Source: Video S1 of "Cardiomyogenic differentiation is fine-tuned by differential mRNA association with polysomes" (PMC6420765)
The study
The authors differentiate a human embryonic stem cell line, the hES-NKX2-5 eGFP/w reporter line, towards heart muscle cells with a staged protocol. They sequence ribosome-free and polysome-bound RNAs at days 0, 1, 4, 9 and 15 to examine gene regulation along the way.

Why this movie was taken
It is part of the basic description of the differentiation protocol. It shows live embryoid bodies (EBs, floating three-dimensional clusters of differentiating cells) at day 15, the stage the protocol assigns to cardiomyocytes. No treatment is stated for this movie. It is a single panel of transmitted light; no fluorescence is apparent in the frames, although the line carries an eGFP reporter for NKX2-5. The paper says EBs were viewed on a Leica DMI6000B microscope. EBs of various sizes and shapes are in view, some cut off by the frame edge. Frame interval, playback speed and scale are not given, and no clock or scale bar is printed.

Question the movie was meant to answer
How do the EBs look and behave at this stage, and does anything about them change over the recording, and if so, where and with what timing?

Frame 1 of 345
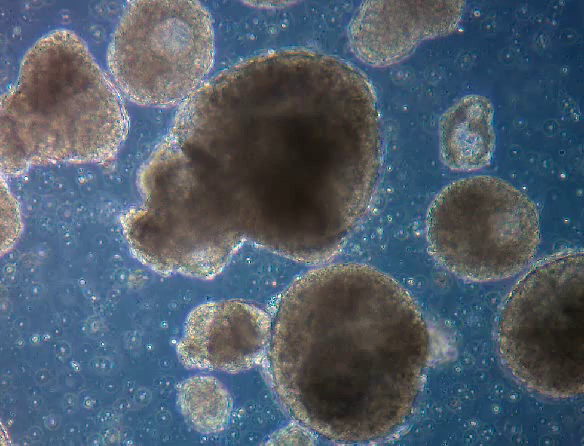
The embryoid bodies (EBs) are floating tissues grown from human embryonic stem cells, filmed at the stage when the protocol expects cardiomyocytes. In such cultures, Wnt, BMP and activin/Nodal signalling typically drives cells through mesoderm to NKX2-5-positive cardiac progenitors, which then assemble sarcomeres. Immature human cardiomyocytes often beat without nerves: membrane currents and calcium cycling depolarise them spontaneously, calcium entry triggers more release from internal stores, and troponin lets myosin pull on actin. Gap junctions spread the excitation, so a connected muscle patch shortens together and drags non-muscle neighbours passively. The movie can test whether any EB does this, which part moves, and whether separate EBs share a rhythm.

At this moment the EBs are compact and intact, with smooth rims suggesting cohesive outer cells. The largest ones look darkest centrally, mainly because light crosses more tissue; dead cells in a poorly oxygenated core could add to this. Rounded pale areas in several EBs are probably fluid-filled cavities or thinner tissue. The largest EB carries irregular lobes, perhaps from fusion or uneven growth, and a small EB abuts the large round one below it, where tissue may be bridging them. Cell identity cannot be read without the reporter, and one still cannot show beating.

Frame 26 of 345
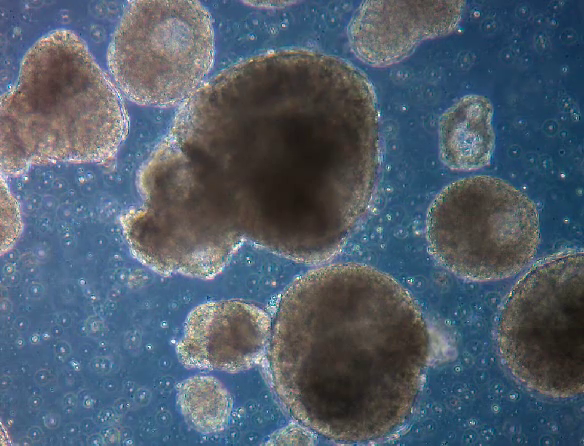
The largest EB begins a small contraction at the end of this interval. Around frame 25 the middle of its free wall, on the side away from the lobes, draws in, the deep shadows of its interior shift, and the lobes and the notch beside them edge outward. Its upper wall does not yet descend and may even bulge slightly. Before this the aggregate hardly changes. The large round EB below and the EB beside the upper wall keep their outlines and positions, so drift of the whole dish or refocusing is a poor explanation.

If this is a beat, calcium released in coupled cardiomyocytes would be engaging actin and myosin, and the moving shadows would be tissue bunching or tilting in the light path. The uneven start suggests that muscle deep in the main body or along the free wall shortens first, while tissue not yet active, including the upper wall and lobes, is pushed or stretched. The still EBs may lack enough connected muscle, or may simply be between beats.

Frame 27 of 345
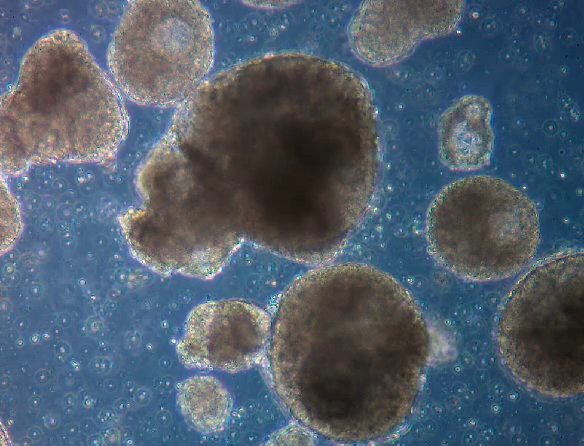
The largest EB is now clearly contracting, and the faint movement of the last note was the start of this stroke. Its rounded shoulder flattens and its upper wall pulls inward, while the paler band beneath that wall darkens and the deep shadows rearrange. Tissue there is probably bunching and tilting as it shortens. The stroke is ordered: the free wall moved first, and the upper wall follows about two frames later.

Such a broad pull within a few frames fits excitation crossing gap junctions quickly, with cardiomyocytes releasing calcium in rapid succession, although late-moving tissue could also simply be taking up slack. Slow growth or cell crawling would not move a whole wall this abruptly.

The large round EB stays put, but the small pale EB facing the free wall is drawn slightly toward it, probably by medium following the retreating wall. The lobes shift outward and the lower free flank bulges a little, as expected if near-constant-volume tissue is pushed aside, though weak muscle in the lobes cannot be excluded. Relaxation has not yet been seen, so neither rhythm nor beat duration can be judged.

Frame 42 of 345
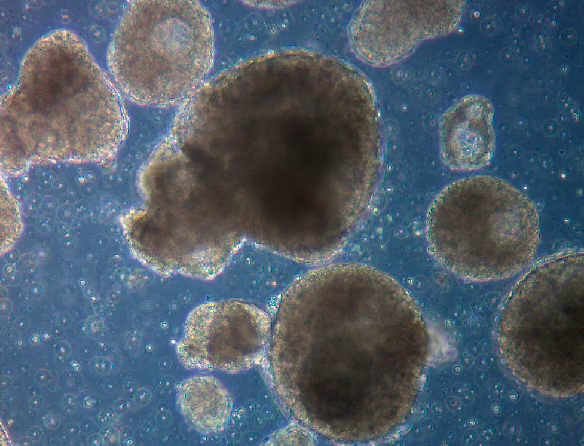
The largest EB relaxes, completing the stroke of the last note and making a heartbeat-like twitch the best reading. The wall pulls in a little further and stays there briefly, then rises; the flattened shoulder rounds out again and the paler band beneath the upper wall reopens. About two-thirds of this recovery is over by frame 35, and the rest creeps back slowly over the following frames, so relaxation is clearly slower than the inward pull.

That asymmetry is typical of cardiac muscle: calcium release is abrupt, whereas relaxation must wait for SERCA to pump calcium back into stores and for the sodium–calcium exchanger to expel it. Cross-bridges then detach, and stretched matrix and passive neighbouring cells probably spring the wall back. The slow tail is probably viscous, with soft tissue and medium resisting the final rebound.

The lobes slip back toward the body, and the small pale EB slips back as the wall returns, supporting passive coupling of both. The other EBs keep their shapes, so no shared beat is evident. No second strong stroke follows yet, and rhythm remains unknown.

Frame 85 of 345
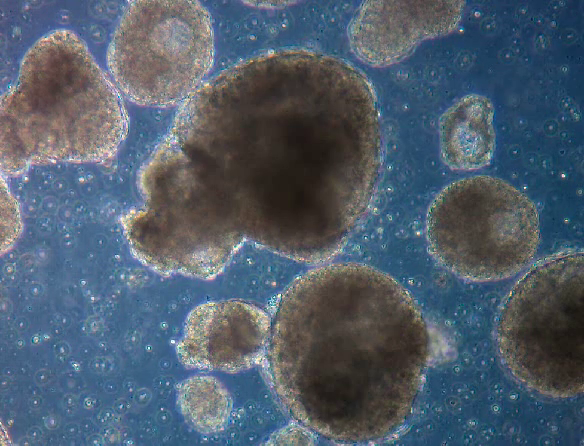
The largest EB stays relaxed, while the large round EB below it makes a strong beat of its own. At about frame 52 its lower margin pulls upward, by frame 54 the stroke is complete, and its dark interior shadow spreads and rearranges. The tissue shortens by roughly 3% along this axis and widens by about 1% across it, as near-constant-volume muscle should. The flank beside the small attached EB bulges and pushes that EB aside. Most of the deformation is gone by about frames 63–65, and the rest fades slowly. The largest EB's outline holds still, so refocusing or fluid drift is a poor explanation.

This EB therefore probably has a connected muscle patch too, and was earlier between beats rather than lacking muscle. The fast pull and slower recovery resemble the largest EB's stroke, although one event cannot give a rhythm. The largest EB shows no matching stroke, so the two are probably paced separately, as expected when no gap-junction path joins them.

The largest EB's pause is far longer than its twitch. Its cells have probably repolarised and refilled their calcium stores, and are waiting for slow spontaneous depolarisation to reach threshold.

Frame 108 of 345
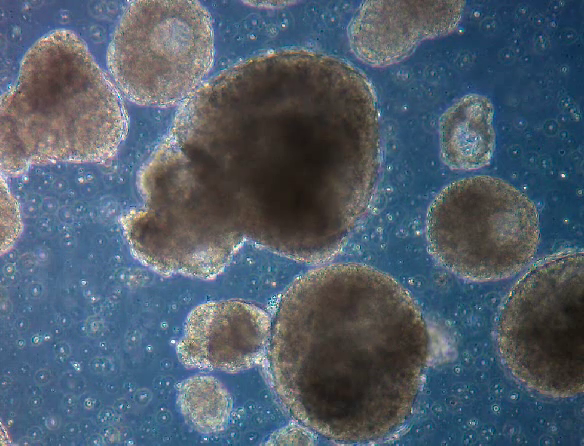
The embryoid bodies stay mechanically quiet over most of this interval. The largest EB keeps its rounded upper wall, open pale band and lobe positions, and the round EB below it does not repeat its stroke, so it has not yet shown a rhythm.

The largest EB has now rested for about 70 frames after a twitch of roughly ten, so it spends most of its time in a diastole-like state. Its outline has not crept inward, which suggests that calcium has fallen low enough to leave little lasting tension. Its pacing cells are probably depolarising slowly through inward currents such as funny current and sodium–calcium exchange, both recorded in human embryonic stem cell cardiomyocytes (PMC3477113), although transmitted light cannot show this. Cooling on the microscope stage could also slow them.

From about frame 106 the middle of its free wall edges inward very slightly, in the place where the first stroke began. This may be the start of a second stroke, but the shoulder and upper wall have not followed.

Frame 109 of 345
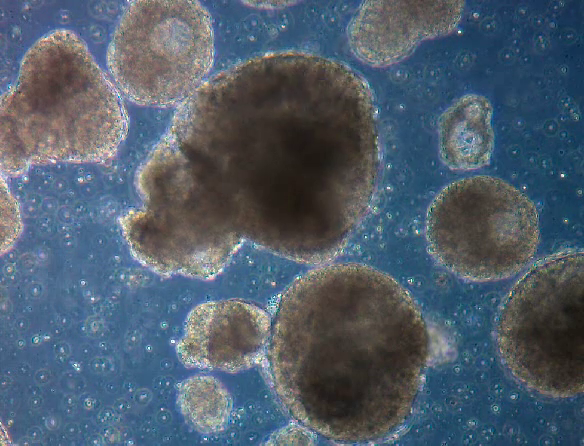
The largest EB contracts again, and the repeat turns a single twitch into beating. The faint movement of its free wall was the start: within one frame step the upper shoulder on the free side now flattens, the upper wall drops inward, the deep shadows and pale band rearrange, and the lobes slide outward while the notch moves less. The shoulder has nearly finished its excursion while the upper wall is about halfway, the same order as in the first stroke. So the same connected cardiomyocyte patch is probably firing again, with excitation spreading from near the free wall along a similar gap-junction path. A chance bump or passing current would be unlikely to reproduce the pattern. The small pale EB is again drawn toward the retreating wall, as displaced medium would make it do.

The strokes lie about 82 frames apart, which gives a first estimate of the cycle and fits pacing cells slowly drifting back to threshold. One interval cannot show regularity, and without a stated frame rate it cannot become beats per minute. The round EB below does not join in, and its own beat fell between these two, consistent with separate pacing.

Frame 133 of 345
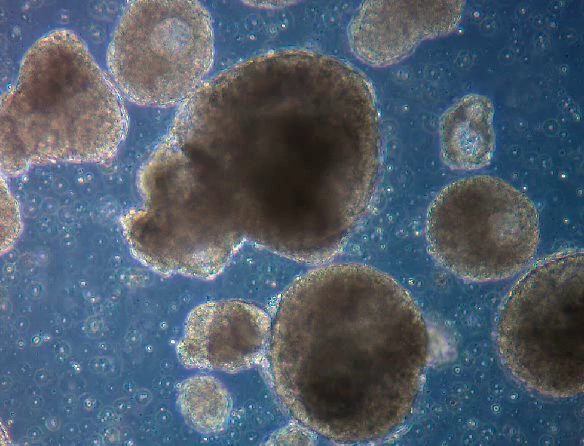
The largest EB relaxes from its second beat and returns to rest. It is still drawn in at about frame 113, but by frame 117 its upper wall has largely risen, the free-side shoulder has rounded out and the pale band beneath the rim has reopened. A small remainder then recovers slowly. Recovery again takes several frames after an abrupt inward pull, much as in the first beat, so the contraction repeats in duration as well as place.

That repeatability suggests the cardiomyocytes clear calcium, probably mainly through SERCA and sodium–calcium exchange, at a similar rate each cycle, and that their stores refill enough for a comparable next release. The lobes slide back slightly toward the body, which again fits passive coupling to a muscle patch in the main mass.

No persisting shortening is evident, so the tissue is back in its diastole-like pause. The round EB below gives no stroke here, so its rhythm is still unknown; a third beat of the largest EB is needed to test regularity.

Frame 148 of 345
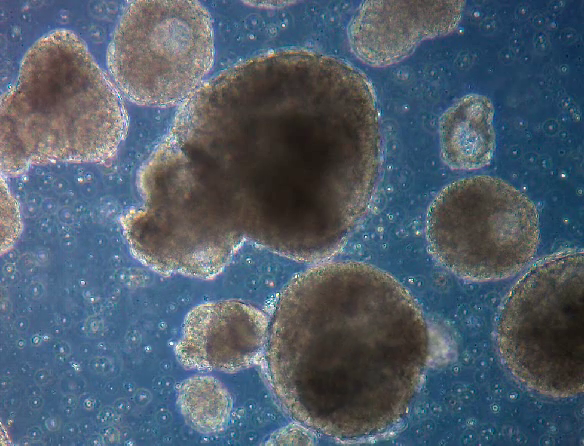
The large round EB below the largest one contracts again, so its earlier stroke was a real beat that repeats. Between about frames 143 and 145 its lower margin pulls upward, its interior shadow spreads and its flank beside the small attached EB bulges outward. The excursion matches the first one in size and place. It is still deformed at frame 148, so relaxation is barely under way. Because tissue volume changes little, shortening along one direction probably pushes this flank out.

The small EB is nudged the same way without clearly changing shape, suggesting it is carried passively by the contact between them.

The largest EB keeps its resting outline, so a passing current or focus change is unlikely. The round EB's two beats lie about 91 frames apart, against 82 for the largest EB. Its first movement now follows the largest EB's by about 37 frames, against 27 before. Similar rates could reflect similar pacemaker currents and temperature, while a long lag that grows from one cycle to the next argues against direct electrical spread and favours separate pacing.

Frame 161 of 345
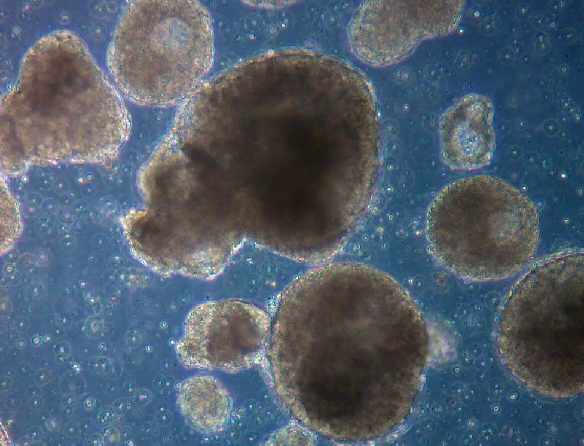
The large round EB relaxes from the contraction of the last note, so a second full cycle has now been seen and its beating is well supported. By about frame 155 its lower margin has mostly settled back down, the bulging flank has drawn in and the interior shadow has gathered again into its lower half, with only slow change after that. Falling calcium is probably releasing the cross-bridges while passive tissue elasticity restores the shape. The attached small EB slides back with the flank, again suggesting that here it is carried by the contact.

The largest EB keeps its resting outline, so the two tissues still show no joint stroke.

From about frame 158 the triangular EB on the lobed side of the largest one changes shape: its facing corner is pushed outward, and by frame 161 its tip is drawn inward, while its neighbours stay put. A tip drawn in while a corner is pushed out is what a shortening tissue of near-constant volume should do, so this is probably a contraction in a third EB. It needs to return, and ideally repeat, before it counts as a beat.

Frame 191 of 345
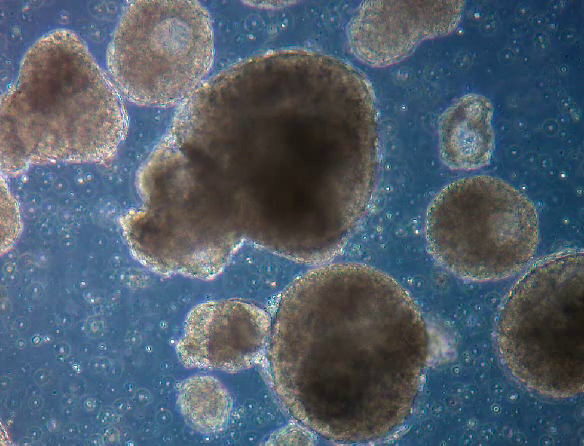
The triangular EB finishes the small excursion noted at the end of the last interval: its facing corner slips back by about frame 166 and then stays put. A quick outward shift and return, while the adjoining round EB holds still, fits a brief contraction in a third tissue better than growth or drift, but one event without a repeat leaves its beating tentative.

The largest EB rests through most of the interval, then probably begins a third beat at the end. Its free wall draws in slightly, the deep shadows shift and the lobes edge outward, the same arrangement as in its earlier strokes. The change is still small and needs the next frames to confirm it. If real, it comes about 82 frames after the second beat, matching the first interval and favouring regular pacing over sporadic firing. Pacemaking cells would then be reaching threshold after similar diastolic depolarisations.

The large round EB stays relaxed, so no shared beat appears.

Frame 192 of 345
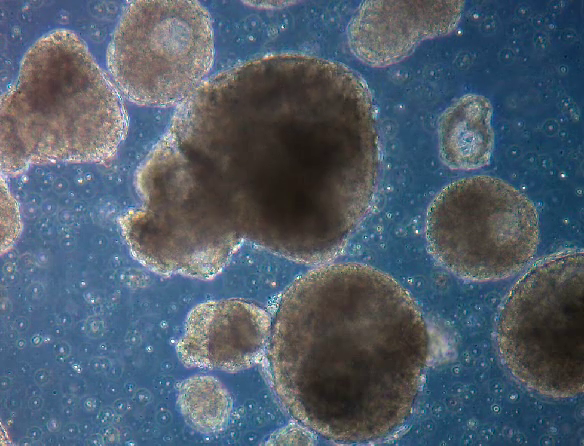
The largest EB makes its third beat, confirming that the faint movement in the last note was the start of a stroke. Within one frame step its upper wall drops inward, the free-side shoulder flattens and the deep shadows shift, while the lobes slide slightly outward and the notch moves little. The lower free flank does not pull in and may even bulge a little, as expected if near-constant-volume tissue shortens mainly from top to bottom.

The main inward pulls now lie 82 and 83 frames apart, so regular slow beating is much better supported than sporadic firing. Such even spacing suggests that one dominant pacemaking group reaches threshold after a similar diastolic depolarisation each time, and that gap junctions recruit the same muscle along a similar path. Three beats are still a small sample.

The round EB below and the triangular EB hold still through this stroke, again favouring separate pacing over a shared mechanical disturbance.

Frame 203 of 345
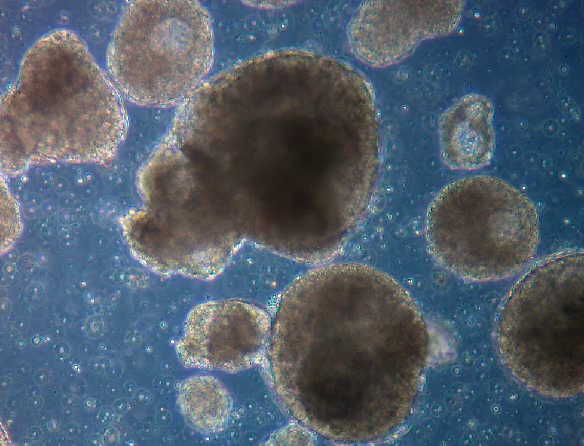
The largest EB relaxes from its third beat, so all three strokes have now shown the same course: a near one-step pull followed by slower recovery. Its wall stays drawn in through about frame 196. The upper wall then rises and the free-side shoulder rounds out, with most of the recovery done by about frame 201, some eight or nine frames after the main pull, as in the first two beats. The lobes slide back toward the body, again as passive cargo would.

That constancy suggests similar calcium release and removal each cycle, probably through SERCA and sodium–calcium exchange, with no obvious fatigue or lingering tension over three beats.

The round EB below and the triangular EB stay still, supporting separate pacing. The small pale EB facing the free wall shifts very slightly outward; fluid pushed by the rebounding wall could do this, so it is not evidence of its own contraction.

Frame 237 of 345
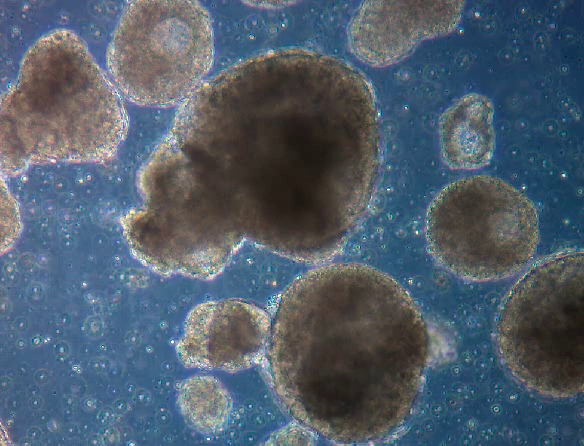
The triangular EB on the lobed side of the largest one contracts again, so it is now probably a third beating tissue. By frame 218 its facing corner is pushed outward and its tip is drawn inward, and both are back by about frame 226. The adjoining round EB and the nearby lobes hold still, which argues against fluid flow or refocusing. The outward push resembles the bulging flank of the large round EB: muscle shortening elsewhere probably displaces this corner.

Its two beats lie roughly 60 frames apart, against 82–83 for the largest EB, yet it showed no such stroke for more than 150 frames before the first. This tissue therefore fell silent or had not yet started when filming began, and then reached threshold sooner than its neighbours. Pacing cells that recover after handling, or that fire only in bouts, could explain this.

The largest EB finishes settling and rests with its wall rounded, as expected in mid-cycle. From about frame 236 the large round EB's lower margin edges upward, roughly where its next stroke is due at a spacing near 91 frames; this is probably the start of that stroke.

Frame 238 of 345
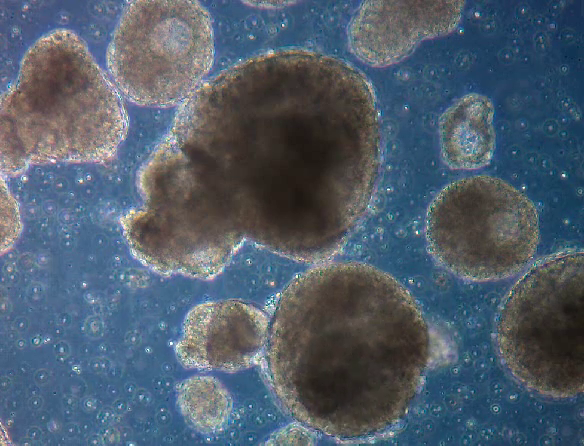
The large round EB contracts for the third time, making it a second repeatedly beating tissue. After the small start of the last note, its lower margin pulls upward within one frame step, its flanks bulge slightly outward and the interior shadow rearranges. Widening as it shortens is what tissue of nearly constant volume should do when its muscle pulls mainly along one axis. The abrupt main pull suggests that excitation crosses its gap-junction network quickly, so that most of the muscle shortens almost together.

The attached small EB is pushed aside without an obvious shape change, again as if carried passively. The largest EB and the other neighbours hold still, so flow or refocusing is unlikely.

This stroke comes about 93 frames after the second, close to the earlier spacing of 91. Its first movement lags the largest EB's by about 46 frames, against 27 and then 37 in the earlier cycles. A shared electrical trigger should keep that lag fixed, so the steady drift strongly favours two independent pacemakers, the round EB's being slightly slower.

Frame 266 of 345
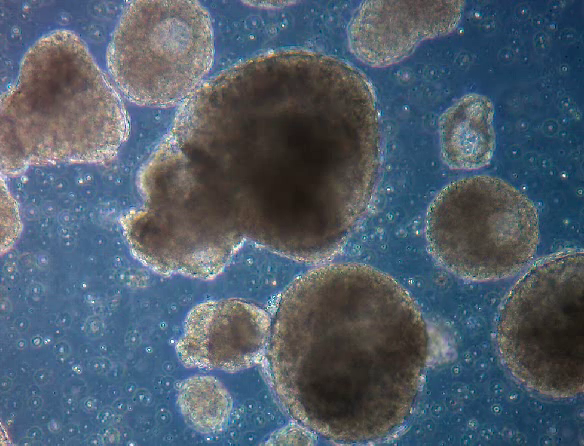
The large round EB relaxes from its third beat, so this tissue again completes a full contraction cycle. Its lower margin settles downward, its flank draws in and the dark interior shadow gathers back into its lower half, with most of the recovery over by about frame 252 and a slow remainder afterward. Falling calcium is probably letting cross-bridges detach while the stretched tissue recoils. The attached small EB slides back with the flank, again carried by the contact.

The largest EB stays at rest with its wall rounded, as expected: at 82–83 frames per cycle its fourth beat is due near frame 274.

At the end, the triangular EB's facing corner is pushed outward and its lower edge shifts, resembling its two earlier contractions. If this is a third beat, it comes about 48 frames after the last, against roughly 60 before. Its pacing would then be less regular than the largest EB's, or speeding up, perhaps because its pacemaking cells are few, weakly coupled or still recovering. The return has not been seen.

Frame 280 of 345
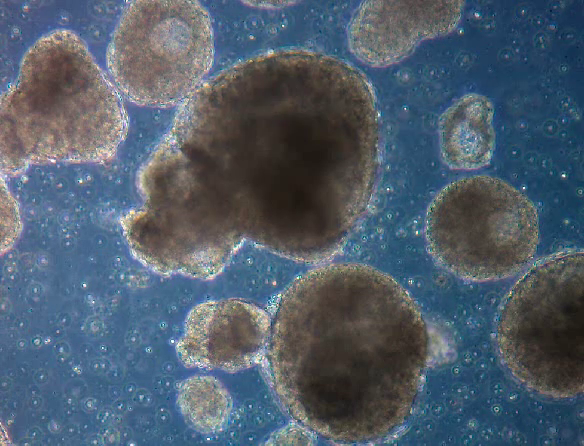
The largest EB delays its fourth beat past frame 274, where I expected it. Its upper wall stays rounded through frame 280, but from about frame 279 the middle of its free wall edges inward, where its earlier strokes began. A fourth stroke is therefore probably starting late, close to 89 frames after the third, against 82 and 83 before, and my case for regular pacing needs softening. Its pacemaking cells probably took longer to reach threshold. In beating human embryonic stem cell EBs on electrodes, intervals typically vary by only about 2% (PMC6773847), so a delay of some 7% is large for ordinary jitter, though those EBs were older and chosen because they beat. Small changes in inward current, calcium-store release or temperature could lengthen the pause.

The triangular EB's tip is drawn in by frame 269, and its corner and lower edge slip back by about frame 275, completing its third contraction. The adjoining round EB does not move with it. Three similar strokes make beating well supported, and its intervals are shortening, from roughly 60 to 48 frames. The large round EB rests, as expected early in its own longer cycle.

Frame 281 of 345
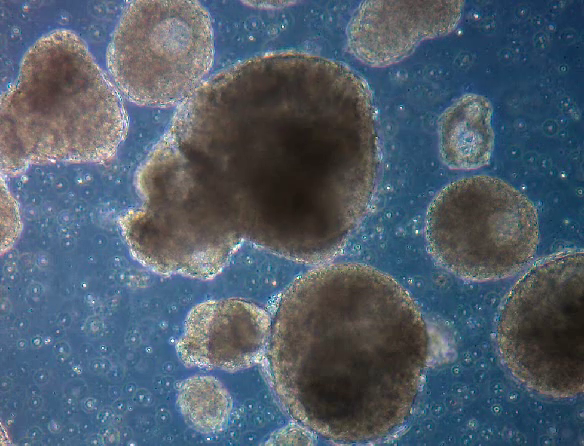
The largest EB makes its fourth beat, confirming that the faint movement in the last note was its start. In one frame step the shoulder on the free side flattens, the upper wall drops partway inward, the free wall draws in and the deep shadows rearrange, while the lobes slide outward and the notch moves less. The shoulder again leads the upper wall. The same muscle patch is therefore probably being recruited from near the free wall along a similar gap-junction path.

The main pulls are now 82, 83 and 89 frames apart. Because the stroke itself looks unchanged, the delay probably lies in the pacemaking step: a slightly slower diastolic depolarisation, from variation in inward current or calcium-store release, or from cooling. One longer interval cannot show a lasting slowdown.

The large round EB and the triangular EB hold still, again favouring separate pacing. The small pale EB moves toward the retreating wall, as displaced fluid could make it do.

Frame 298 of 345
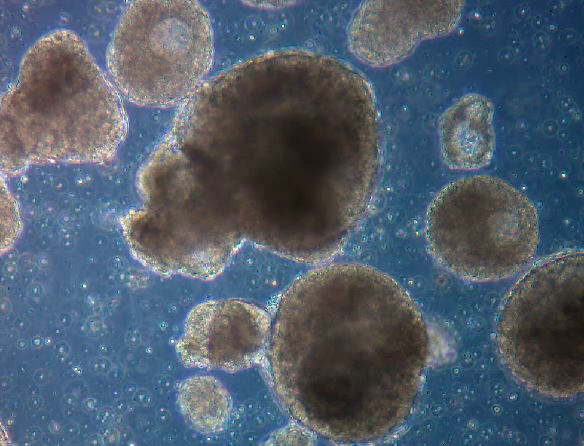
The largest EB relaxes from its fourth beat and is back at rest well before this interval ends. Its upper wall is still drawn in around frame 284, is clearly rising by frame 287 and has mostly recovered by about frame 289. The free wall and its shoulder round outward again while the lobes slip back toward the body. Recovery some eight frames after the pull matches the first three beats, so the longer pause before this stroke did not noticeably change how the muscle clears calcium and releases its cross-bridges.

That supports placing the delay in the pacemaking step rather than in contraction. Substantial cooling should also have slowed SERCA and prolonged relaxation, but a small effect would be hidden at this sampling.

The small pale EB shifts slightly outward again as the wall rebounds, consistent with displaced fluid carrying it. The large round and triangular EBs show no clear stroke, so the three tissues still show no shared beat.

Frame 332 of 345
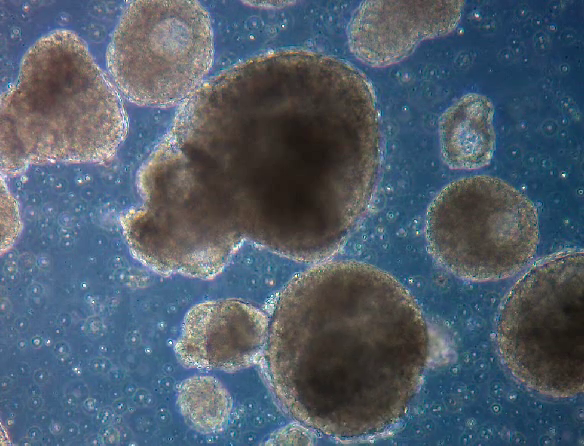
Three EBs contract in turn over this interval, and one of them is new. At about frame 304 the small EB attached to the large round one changes shape by itself: its upper rim flattens and its dark core shifts, recovering by about frames 318–321. The round EB is in mid-rest and is only drawn slightly toward it. Until now the small EB was merely carried along, so it is probably a fourth tissue with working muscle. Its contraction did not trigger the round EB, so the contact passes force but apparently not excitation.

The triangular EB makes its fourth contraction around frame 308 and relaxes by about frame 318. Its intervals have shortened from roughly 60 to 48 to 42 frames, so its pacing cells reach threshold progressively sooner. The largest EB's last interval lengthened, so warming shared by the whole dish is an unlikely cause.

The large round EB contracts again from about frame 330: its lower margin rises, its flank bulges and the small EB is pushed aside. This comes about 94 frames after its third beat, and its lag behind the largest EB reaches about 51 frames, after 27, 37 and 46. That steady drift strengthens the case for separate pacemakers. The largest EB rests in mid-cycle.

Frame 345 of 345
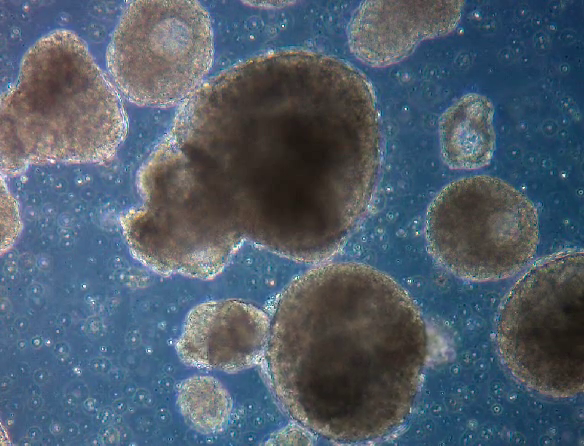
The large round EB relaxes from its fourth beat, and the small EB attached to it then contracts again as the movie ends. The round EB's lower margin settles downward, its flanks draw in and the interior shadow gathers back into its lower half, with most of the recovery done by about frames 339–341 and a little still left. Falling calcium is probably letting cross-bridges detach while the stretched tissue recoils.

The small EB first slides back with the flank. At about frame 344 its rim flattens and its core shifts as in its earlier stroke, some 40 frames before, and the round EB's flank is drawn slightly toward it. The repeat makes muscle in the small EB much more likely. Its relaxation is not recorded.

The largest EB rests; at 82–89 frames per cycle its fifth beat would fall after the recording ends. The triangular EB shows no contraction here.

Over the whole movie, three EBs beat repeatedly and a fourth begins late, each with its own timing, while the others show no clear stroke. Day-15 EBs therefore differ in visible muscle function, probably in the amount and coupling of cardiomyocytes, although still EBs may contain muscle too weak or slow to detect here.

